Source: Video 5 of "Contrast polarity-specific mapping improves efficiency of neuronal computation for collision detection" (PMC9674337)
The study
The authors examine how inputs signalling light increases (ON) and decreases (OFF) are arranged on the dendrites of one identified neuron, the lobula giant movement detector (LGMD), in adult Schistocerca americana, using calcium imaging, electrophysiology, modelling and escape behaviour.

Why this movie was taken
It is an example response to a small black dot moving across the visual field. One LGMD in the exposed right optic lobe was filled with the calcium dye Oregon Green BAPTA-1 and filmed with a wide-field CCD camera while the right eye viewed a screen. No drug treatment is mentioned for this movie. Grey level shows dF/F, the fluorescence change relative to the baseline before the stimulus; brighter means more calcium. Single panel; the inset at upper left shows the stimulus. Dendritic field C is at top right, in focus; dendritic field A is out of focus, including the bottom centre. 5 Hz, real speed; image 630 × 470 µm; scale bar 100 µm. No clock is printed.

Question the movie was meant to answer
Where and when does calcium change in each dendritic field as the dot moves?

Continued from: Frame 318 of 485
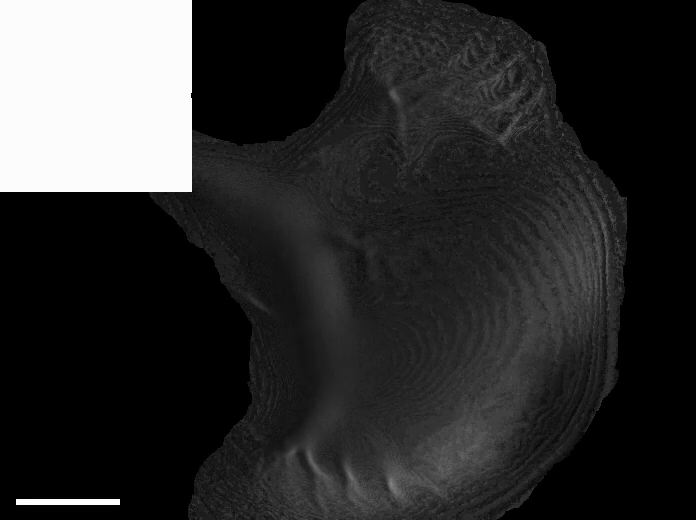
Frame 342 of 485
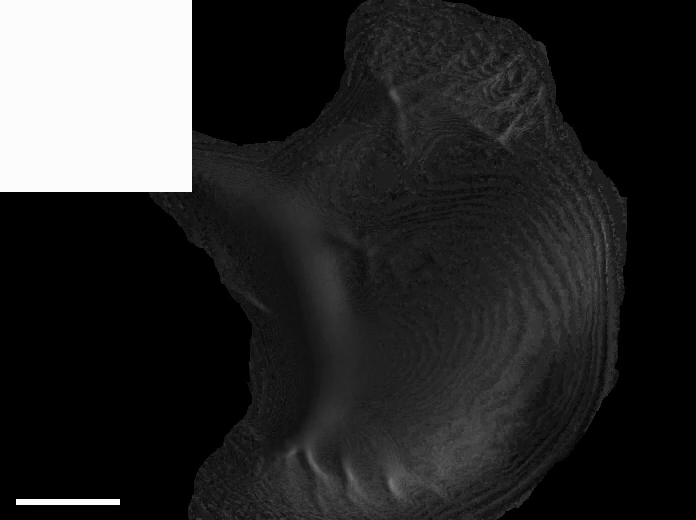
The LGMD is now recovering without visual input, and calcium keeps falling in field A. The last sliver of the dot is gone within about 0.2 s and the screen then stays blank. Over 0.8 s the diffuse trail dims. The dendrites recruited last, at the far end of the band, lose about a third of their signal, and the older core about a fifth. Their faster fall just after the dot's exit supports weak input having held them up until then. No new branches light up, so the dot's complete departure leaves no delayed ON response that this recording can resolve. With no dot left to drive the afferents, this fall most simply reflects calcium extrusion, with dye buffering probably prolonging it.

The brightest first-lit branch fades too, somewhat more slowly than the core around it, so residual calcium is still leaving it; the crisp edges at the base change less and may be partly tissue shift. Field C loses about a third of what remained, so it is still clearing and not yet settled. The main neurite is close to its resting level.

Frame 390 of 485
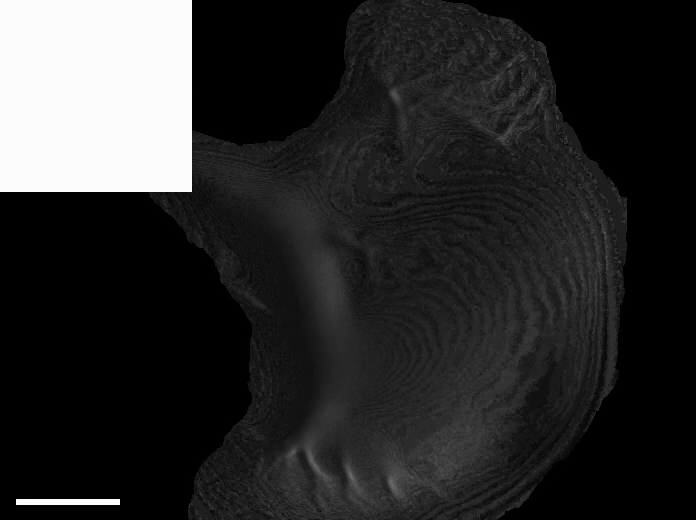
The LGMD goes on recovering in front of the blank bright screen, and calcium in field A drifts down without any new entry. Over 1.6 s the diffuse trail dims smoothly. Dendrites on the fan's outer side, recruited last, now barely stand out, while the older core nearer the first-lit branches keeps a faint glow. That order is the reverse of recruitment. A lower starting level is only part of the reason, because the late dendrites lose roughly half of what remained while the core loses about a fifth. Thin outer branches may clear calcium faster, or the core, which took up most, may have a slower tail. Slow bleaching or baseline drift would also lower the faintest regions proportionally more, so the time course is not a clean measure of calcium removal.

The brightest first-lit branch fades slowly, as expected for residual calcium, while the fixed crisp edges at the base fit a small tissue shift. Field C keeps only a faint remainder with its fine light-dark edging. The main neurite shows no rebound and no sign of spontaneous arbor-wide activity.

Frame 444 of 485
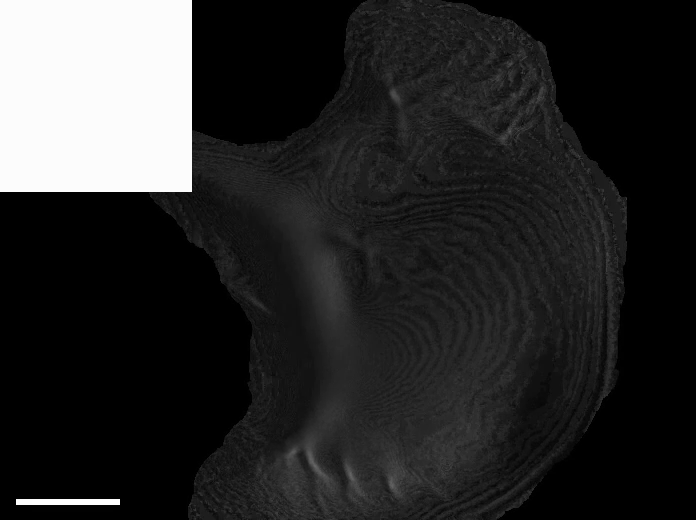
The LGMD is approaching its pre-stimulus state. Over 1.8 s of blank screen, field A's diffuse glow fades gradually with no step or renewed rise, so its excess calcium is probably still being removed. The outer-side dendrites recruited last are now hard to tell from the surrounding fan, and only a weak haze remains around the older core, which has lost about another third.

The brightest first-lit branch also loses about a quarter of its excess, so it holds residual calcium that clears along with the core. The crisp light-dark borders at the base remain, so a small displacement probably contributes there. Late-recruited dendrites have sunk to about their starting level, or slightly below in places, so bleaching or baseline drift is likely part of the late decline.

Field C keeps little beyond its fine edging. Neither field shows spontaneous activity, which supports the earlier rises having been driven by the dot.

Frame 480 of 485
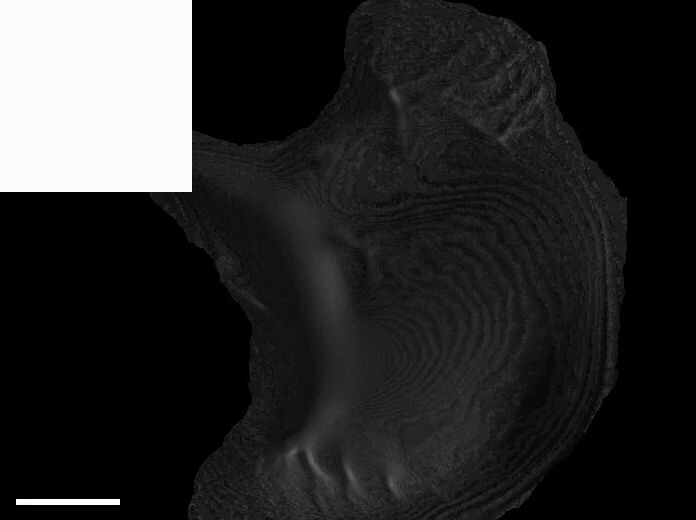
The LGMD has nearly settled, but field A is still giving up its last calcium over this final 1.2 s of blank screen. The haze around the older core thins by about another quarter, leaving roughly a tenth of its peak some 5 s after the dot left. The brightest first-lit branch fades a little as well and keeps somewhat more, so residual calcium there outlasts the rest. The crisp edges at the base hold almost steady, and a small tissue displacement remains the simplest reading for those. Dendrites recruited last lie slightly below their starting level, which points to baseline drift.

Field C keeps its fixed fine edging with almost no excess, and the main neurite is back near the level it had before the dot appeared, so neither needs ongoing input to explain it. No new hotspot arises in either field. This quiet end state, like the quiet start, ties both responses to the dot: a local rise that travelled across field A's branches, and a broader one in field C, shared by the main neurite, that faded while the dot was still moving. This movie alone does not say which of field C's inputs were ON or OFF.

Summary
The LGMD pools retinotopic input from one eye. In earlier work, cholinergic afferents excite field A, while field C was classically linked to inhibition. Each 0.2 s camera image fills six file frames, so the movie spans about 16 s. The neuron was quiet with a blank screen until the dot appeared at about 2.4 s. A field A patch near the lower branches rose within 0.2 s, and field C followed 0.2-0.4 s later. From about 3.6 to 7.4 s, field A's active front moved branch by branch round the outer fan at roughly 80 µm/s, probably as newly darkened facets recruited neighbouring OFF afferents. Calcium lingered behind. Field C rose as a broad band, jumped at 4.4-4.8 s together with the main neurite, peaked at about 5.4-5.8 s and declined from 6 s, with the dot still moving. Field A's front slowed after about 7.4 s and stopped by 8.4 s. The dot reached the edge at about 10 s, with no clear off-response. Calcium then decayed toward baseline by 16 s, with about a tenth of the peak left in field A's core. The main neurite toward the probable spike initiation zone rose and fell with field C, while the thick base of the fan changed little.

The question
The movie answers it well for the overall pattern, less well for fine location and input type. In field A, calcium rises locally and shifts with the dot, from the lower branches (frame 114) through the bright core (frame 150) to the fan's side (frames 174-216). Later glow reaches a little further but is weak (frames 234-252), and the last dendrites hold their signal until the dot leaves (frames 252-306). In field C, calcium rises across a broad band without a compact travelling peak (frames 132-174), then fades during the sweep (frames 192-282). A companion recording of the same neuron helps with input type: a white dot on the same path raises field C sooner and field A later and more weakly, as expected if OFF input dominates field A and ON input excites field C. Blur prevents assignment to single field A dendrites, inhibition is largely invisible to the dye, and this is one example response.

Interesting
1. Field A's front slows and stops although the dot moves steadily. Fewer micrometres of dendrite per degree, the end of the visible map, lateral inhibition or weaker input near the screen edge could explain this. The weakening and slowing are both clear; the cause is not. Reverse the dot's direction, flash isolated positions and refocus on field A.

2. Field C and the main neurite jump together within 0.4 s, peak near mid-screen and decline early, while field A's front carries on. A burst of spikes or strong depolarization entering through voltage-gated channels could explain the step; adaptation, inhibition or uneven mapping could explain the decline. The shared time course is clear; its cause is open. Record spikes during imaging, start dots at different positions, and compare ON-only with OFF-only edges.

3. Field A calcium lingers for seconds, halving in about 2-3.5 s after its local peak over most of the path, probably through slow extrusion and dye buffering. I am confident of the diffuse trail and of the brightest first-lit branch. The crisp edges at the base were present before the dot, so displacement probably contributes there. Use brief local flashes, a low-affinity dye with a calcium-insensitive reference, and lower dye concentrations.

